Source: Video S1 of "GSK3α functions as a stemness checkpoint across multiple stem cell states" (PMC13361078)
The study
The authors culture mouse embryonic stem cells (ESCs) and epiblast-derived stem cells with BRD0705, a selective GSK3α inhibitor, alone or with the tankyrase inhibitor IWR1 (together "BI"), and test self-renewal and developmental potential, including by injecting cells into blastocysts.

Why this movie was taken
It belongs to the tests of what BI-cultured cells can become. The caption refers to E10.5 mouse embryos made by injecting wild-type blastocysts with GFP-labelled ESCs grown in BI; GFP would mark descendants of the injected cells. The frames, however, look like a single greyscale, phase-contrast-type field of attached cells, clumps and many small round bright cells, with no visible GFP signal or embryo outline. It is unsure whether these are cells cultured from such embryos or cells differentiated in a dish; a supplementary figure legend also cites the movie. There are 210 frames; no clock or scale bar is visible in the first and last frames, and frame interval and scale are not stated.

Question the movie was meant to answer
Do any cells or clumps in the field show activity over the recording, and if so where and in what pattern?

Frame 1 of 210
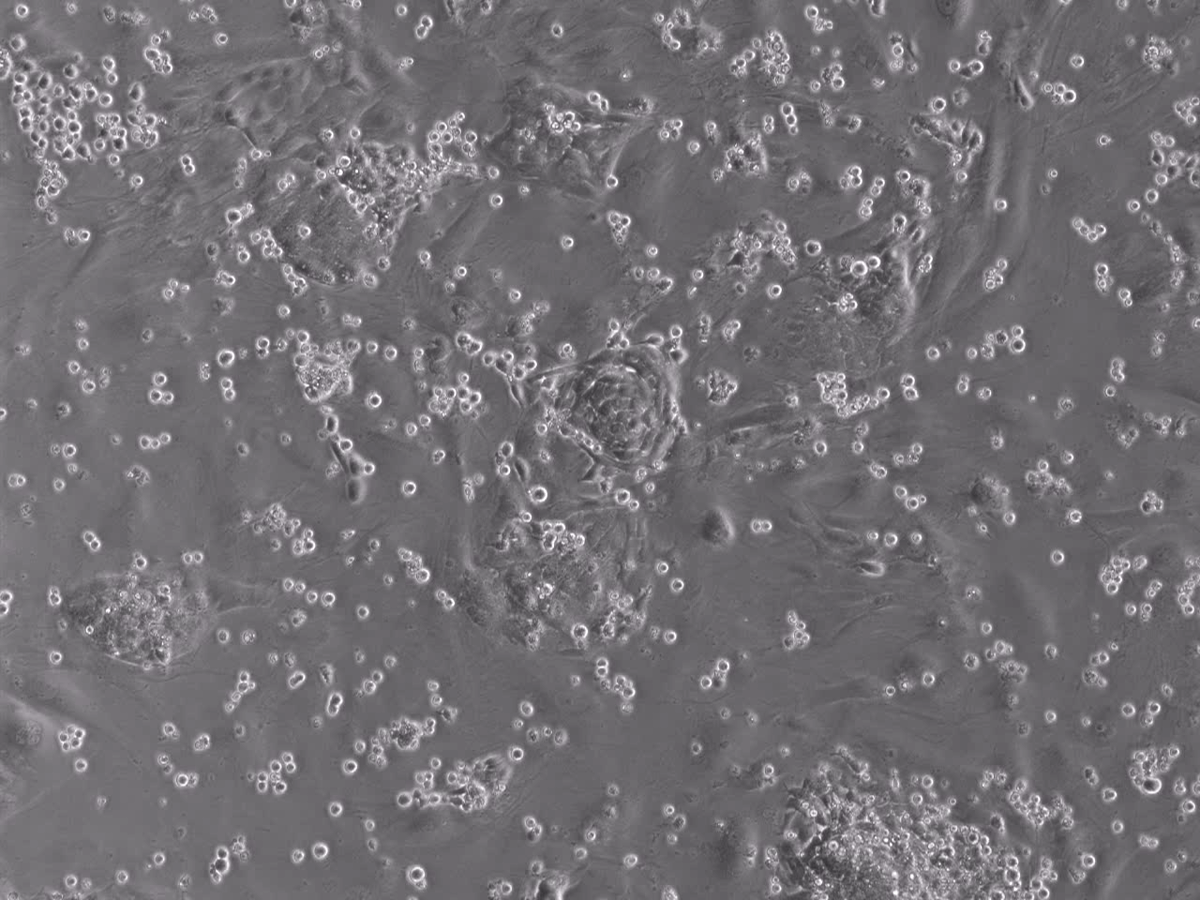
This looks like a mixed primary culture of differentiated cells. The caption refers to E10.5 chimeric embryos, so cells grown out of such embryos are the likelier source, although pluripotent cells differentiated in a dish would also fit. Broad, thin, fibroblast-like cells form a stromal sheet. On it sit dense mounds, a compact nodule near the centre whose outer cells wrap around its core, and, above the nodule, a flatter angular cluster stretched between anchored corners. Small, round, phase-bright cells lie over all of these. They are probably loosely attached or dying cells, though an embryo-derived culture could also carry primitive blood cells.

GSK3 normally helps destroy β-catenin and restrains other pathways. BRD0705 blocks the α isoform, leaving GSK3β largely free to act, while IWR1 stabilises Axin and so limits β-catenin signalling. The broader test is whether cells maintained this way can still form functional tissue.

The most telling activity would be rhythmic contraction. In other cultures, immature cardiomyocytes fire spontaneously, calcium entry triggers their myofibrils, and gap junctions synchronise neighbours. The angular cluster, the nodule and the mounds are all plausible sites, but one still frame shows only architecture, with no sign yet of which cells, if any, contract, and no visible GFP to trace their origin.

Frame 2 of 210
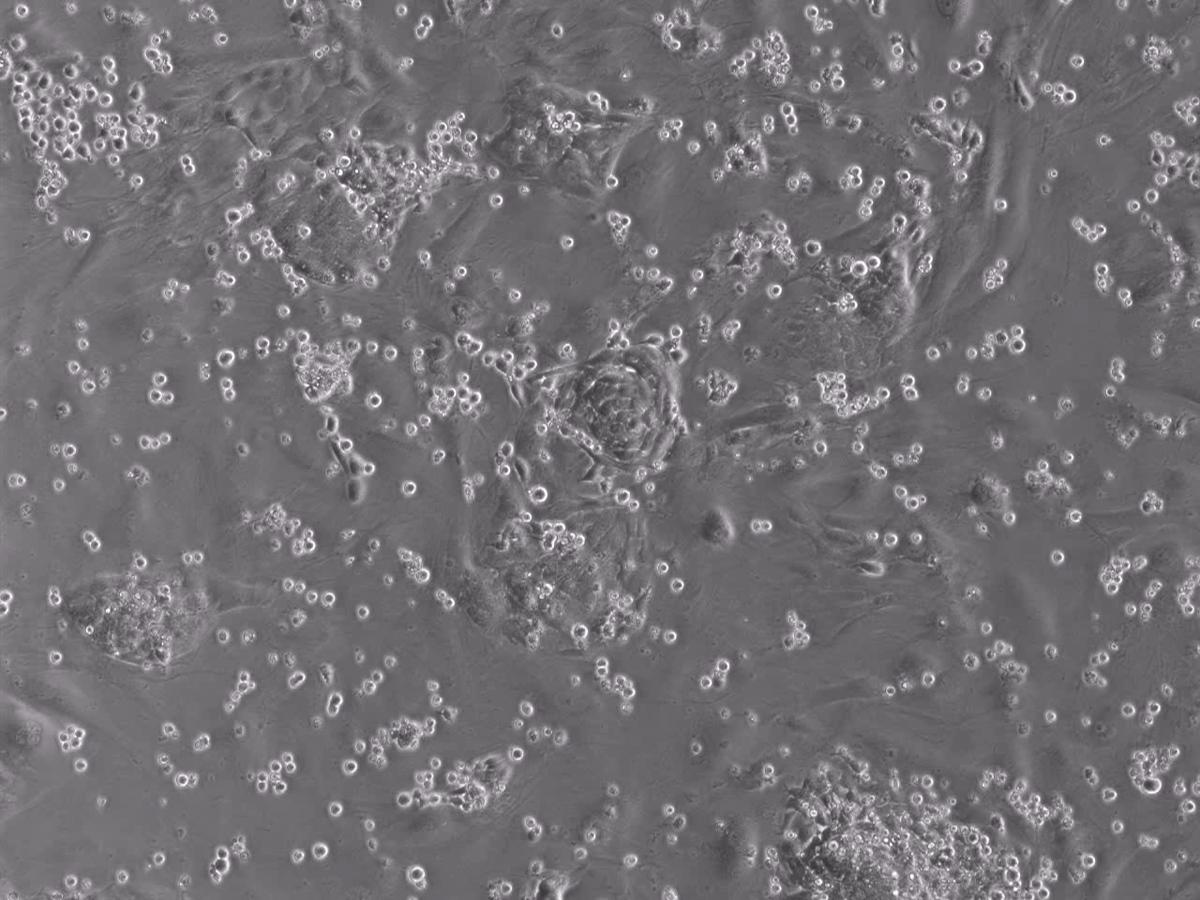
The culture did not visibly change over this step. The mound at the left edge of the field keeps its outline and internal texture, the central nodule's wrapped layers hold their position, and the spread stromal cells show no pulling or wrinkling around either.

Even the small round cells, which are probably only loosely attached, stay in the same pairs and clusters. They would report a tug from the tissue beneath them, so their stillness argues against a contraction stroke between these two frames. It also suggests the interval is short, since over many minutes such cells often drift or jostle, but the interval is not stated.

If cardiomyocytes are present, they could be resting between beats, when cytosolic calcium is low and myofibrils are relaxed. Equally, these mounds may contain no contractile cells. One unchanged pair cannot separate the two; a repeated, localised displacement that returns to this same shape would.

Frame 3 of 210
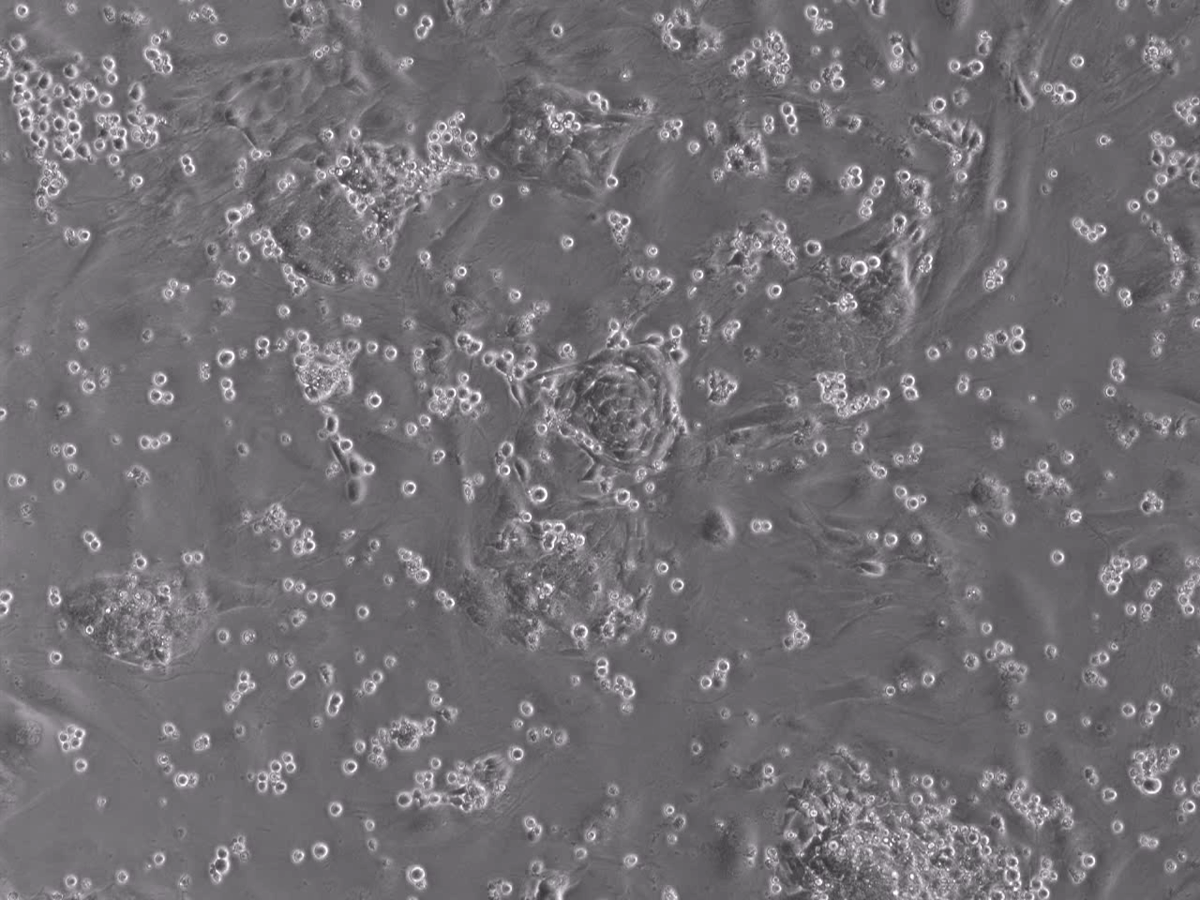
The culture again shows no visible movement. The cells wrapping the central nodule keep their spacing, and the strand of elongated cells running from the small granular clump toward the stroma is neither shortened nor bent. The smooth-edged mound above that clump also keeps its border, and the single round cell resting on it has not shifted, so the tissue beneath it probably did not shorten appreciably over this step.

Three matching frames still fit either contractile cells at rest or tissue that does not contract. In other cultures, immature cardiomyocytes often pause for a second or more between beats while their membrane drifts back to threshold, so at video rate a few quiet frames would be expected. The frame interval is unknown, so this stillness cannot be turned into a beat rate. It does give a consistent resting shape against which a later twitch could be judged.

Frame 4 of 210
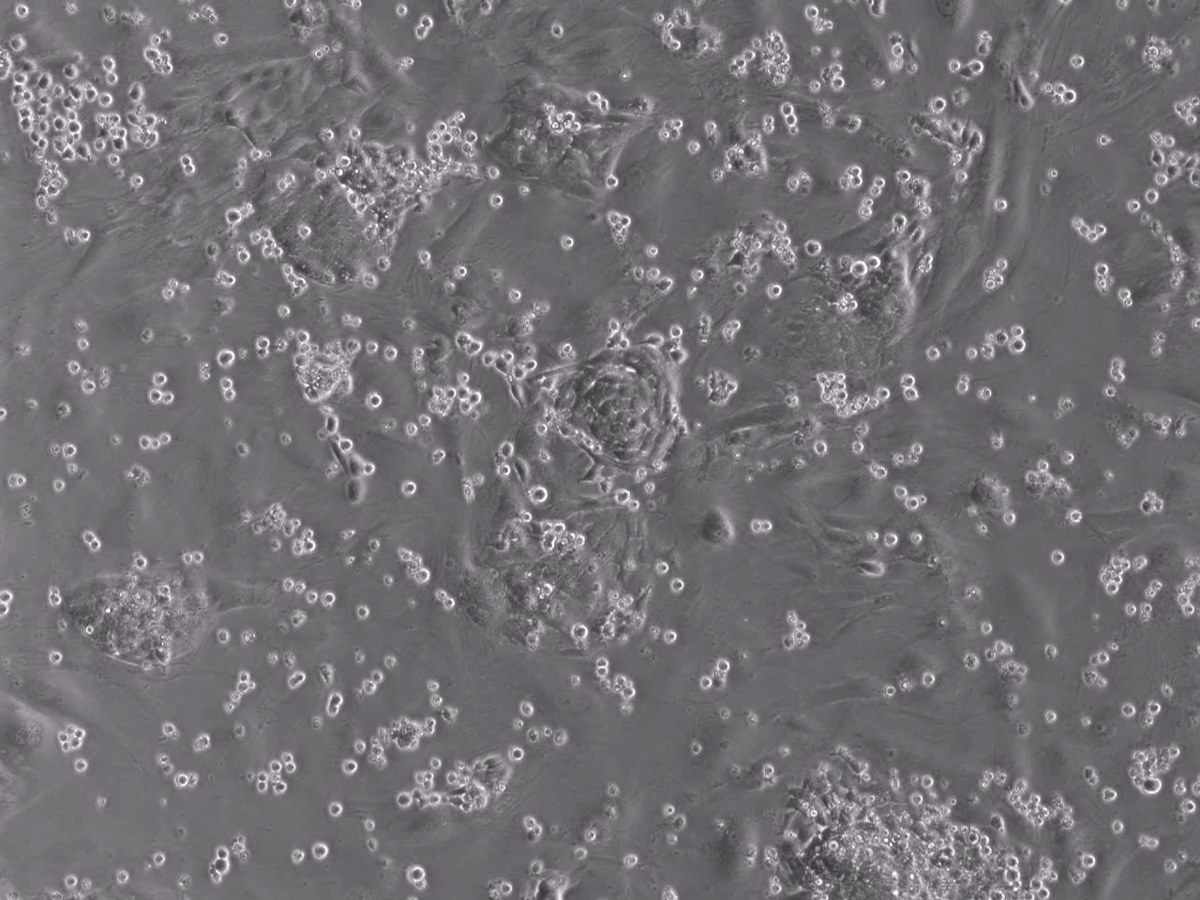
The culture starts no new contraction over this step. The angular cluster above the nodule is at rest: its free edge and the round cell at its lower corner hold still. The left-hand mound also keeps its tapered outline and its anchoring processes.

The nodule is not quite at rest. From frame 1 to frame 4 its rim on the side facing the flat epithelial-looking patch eases outward by a few hundredths of a round cell's width or less, too little to see by eye. A muscle region finishing its relaxation would behave this way: calcium is pumped back into stores, cross-bridges let go, and the stretched matrix slowly restores the resting shape. That would place a contraction just before the recording began, which is a guess, because no stroke has yet been seen and the first frames are also the most heavily compressed.

The mound could be non-muscle tissue whose steady actomyosin tension simply holds its shape, or contractile cells between beats. Four frames are too few to call any part of the field inactive.

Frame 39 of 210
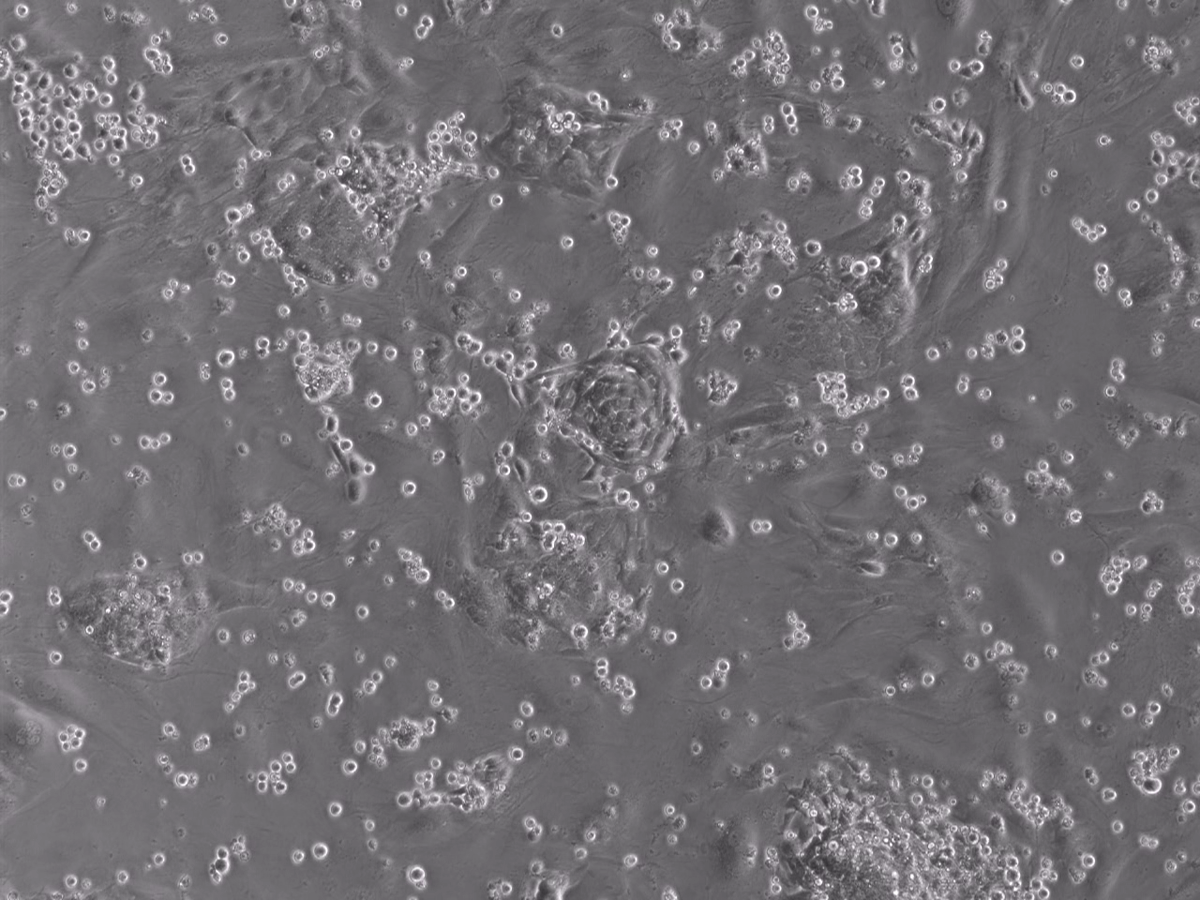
Two separate groups of cells contracted and relaxed during these 35 frames. The angular cluster above the nodule beat twice, at about frames 9 and 28. Each time its free edge snapped inward within one or two frames, stayed drawn in for about nine frames while slowly easing, then let go. All sides of the cluster move toward its middle and the round cell at its lower corner rides with it, so the cells shorten together, as coupled muscle cells do. The excursion is small, less than a tenth of a round cell's width.

The nodule beat once, starting at about frame 31. The wrapped cells on its side facing the flat epithelial-looking patch pulled inward, while the opposite rim barely moved. At frame 39 the angular cluster is back near rest and the nodule still has roughly a quarter of its stroke to release.

Fast shortening with slower release fits calcium-triggered myofibrils followed by calcium re-uptake; steady stromal traction would not rise and fall like this. The stroma, mounds and loose round cells keep their places, so the force stays local. Spontaneous repeated beating makes cardiomyocytes the likeliest source, but no marker shows it.

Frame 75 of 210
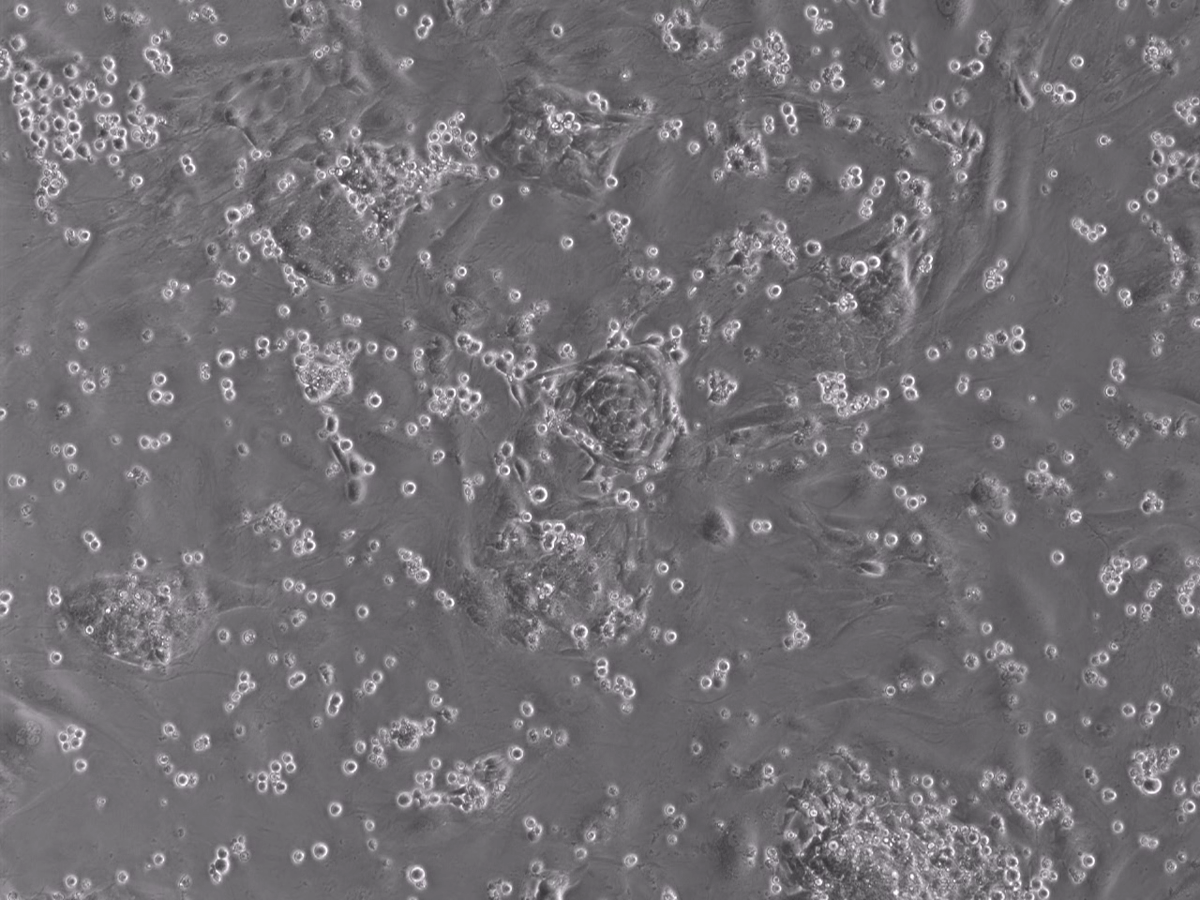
Both contractile groups are caught drawn in at frame 75. The nodule began its second visible stroke at about frame 71, 40 frames after its last, and its rim facing the flat patch is at full inward displacement. The angular cluster began about two to three frames later and has just reached its peak. It had already beaten once in this interval, at about frame 54, so its beats at 28, 54 and 74 are 26 and 20 frames apart.

The near-coincidence looks like chance rather than coupling. In the previous pair the angular cluster led the nodule by three frames; here it follows, and the cluster's beat at 54 had no partner in the nodule. Each group therefore probably has its own pacemaker, with its own spontaneous depolarisation setting the interval.

Within each group the moving parts shorten in step to within a frame, which fits gap-junction coupling among neighbours, though fast mechanical pulling would look similar. The flat patch of close-packed, epithelial-looking cells between the nodule and the outer stroma does not pulse, so tight packing there does not mean muscle. The loose round cells away from the two sites stay put, which confines the force to the beating tissue.

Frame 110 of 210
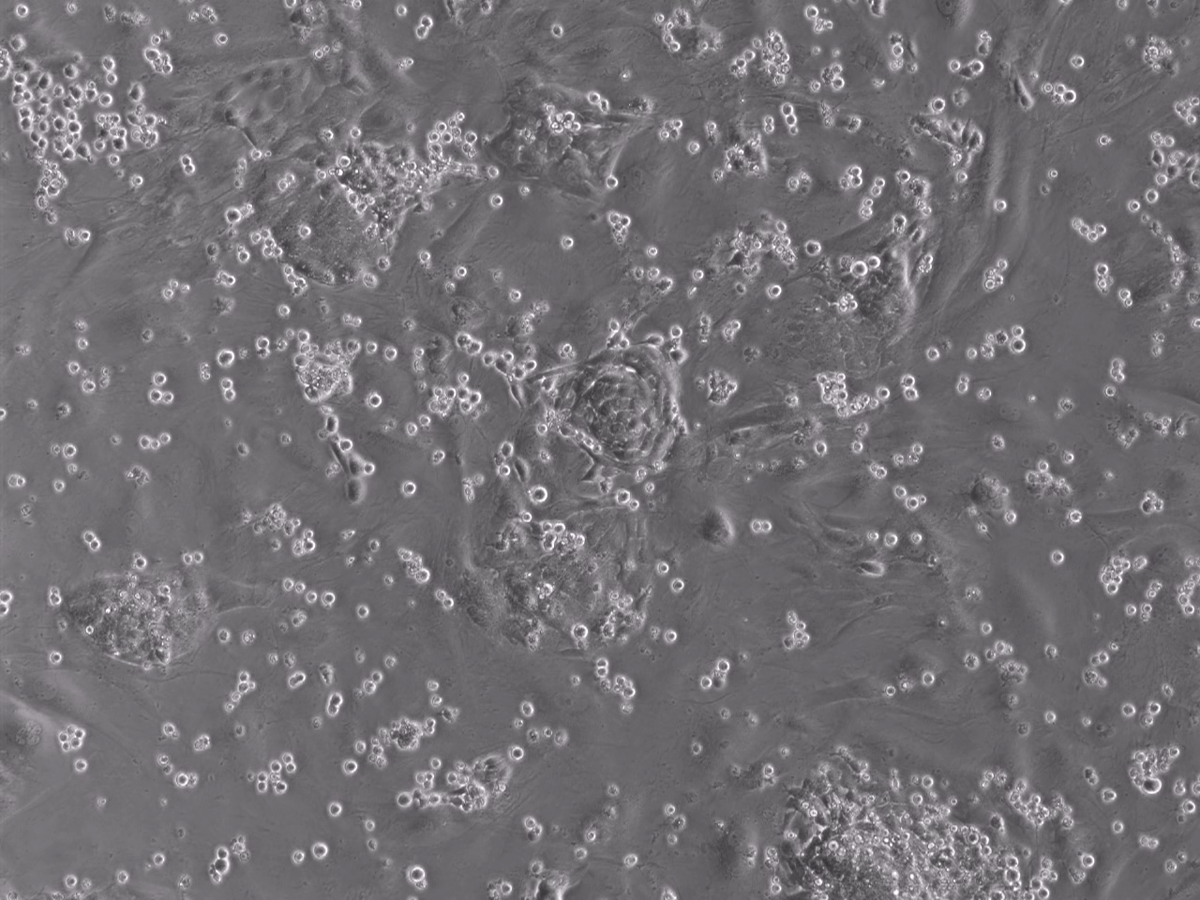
Halfway through, the angular cluster is finishing another beat while the nodule rests. The cluster relaxed from its contraction at frame 75, lay still, and contracted again at about frame 101, some 27 frames after the last; at frame 110 about a fifth of that stroke remains to be released. The nodule let go of its own stroke by about frame 85 and has not fired again, so it gave no response when the cluster contracted.

That mismatch strengthens the case for two independent pacemakers. The gap between them, about one nodule width, is filled by stroma that neither shortens nor carries a visible wave. In other cultures, myofibroblasts joined to cardiomyocytes through connexin 43 impair impulse spread [PMC10920281], so poor conduction here is plausible but untested.

The bright round cells around the nodule and on the flat patch neither bleb, fragment nor divide visibly. Cells actively undergoing apoptosis often bleb within minutes, so these are probably quiescent or already dead, or the recording is too brief to show it. Those resting on the cluster are carried a little with each stroke and return, which marks them as passengers rather than contractile cells.

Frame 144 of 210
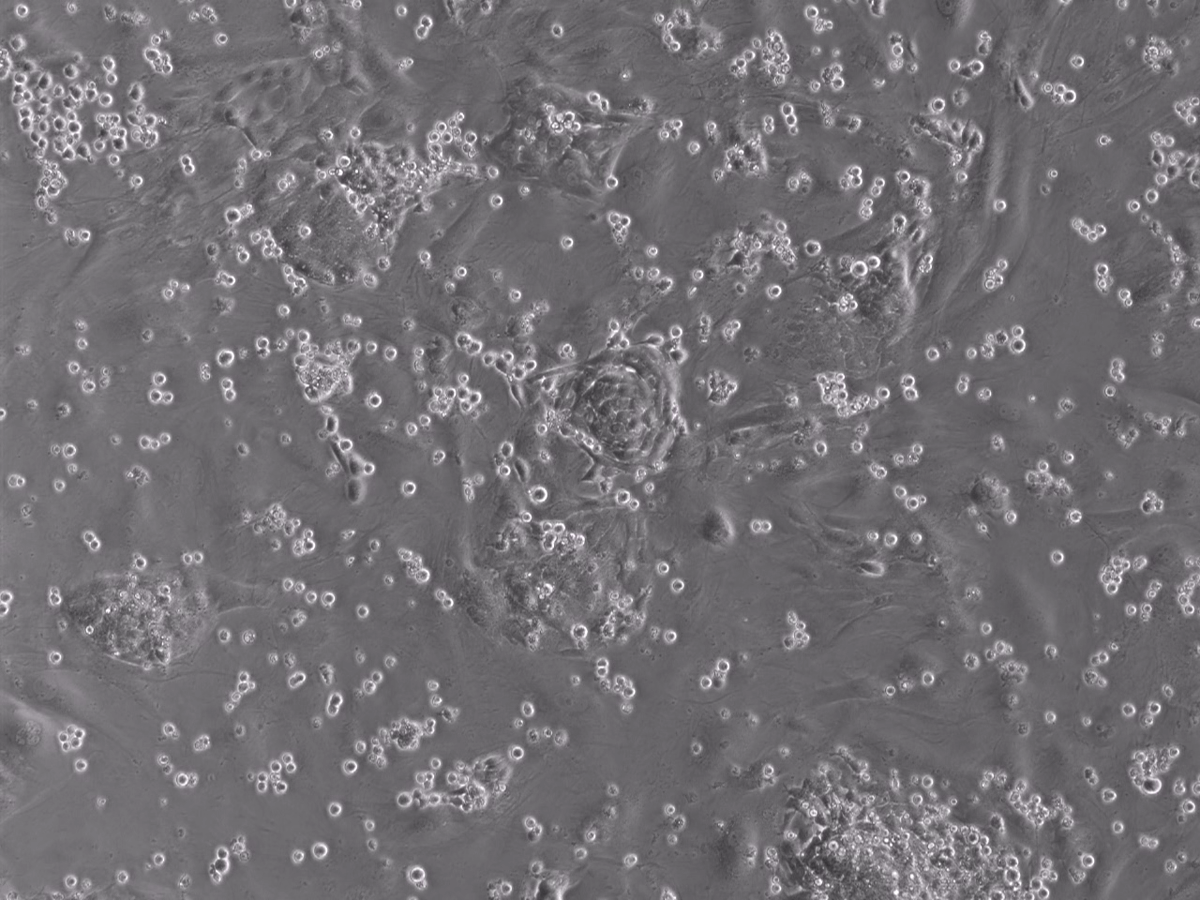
Both contractile groups have beaten once more and are at rest at frame 144. The nodule contracted at about frame 121, 50 frames after its previous stroke, and the angular cluster at about frame 128, 27 frames after its own. This time the nodule led by about seven frames and was nearly relaxed before the cluster began, so neither consistently triggers the other.

The cluster's contraction again lasted longer, about eleven frames against seven in the nodule. A longer mechanical pulse could come from a longer action potential, slower calcium removal or a different load, and this unlabelled view cannot choose between them. Each group returns to its earlier outline, so relaxation is essentially complete, with no contracture.

The flat patch, the taut fold along its outer edge and the stroma below do not pulse with either group. They keep steady traction balanced by adhesion, which shows that the strokes spend their force locally and that most of the tissue in view is not contractile.

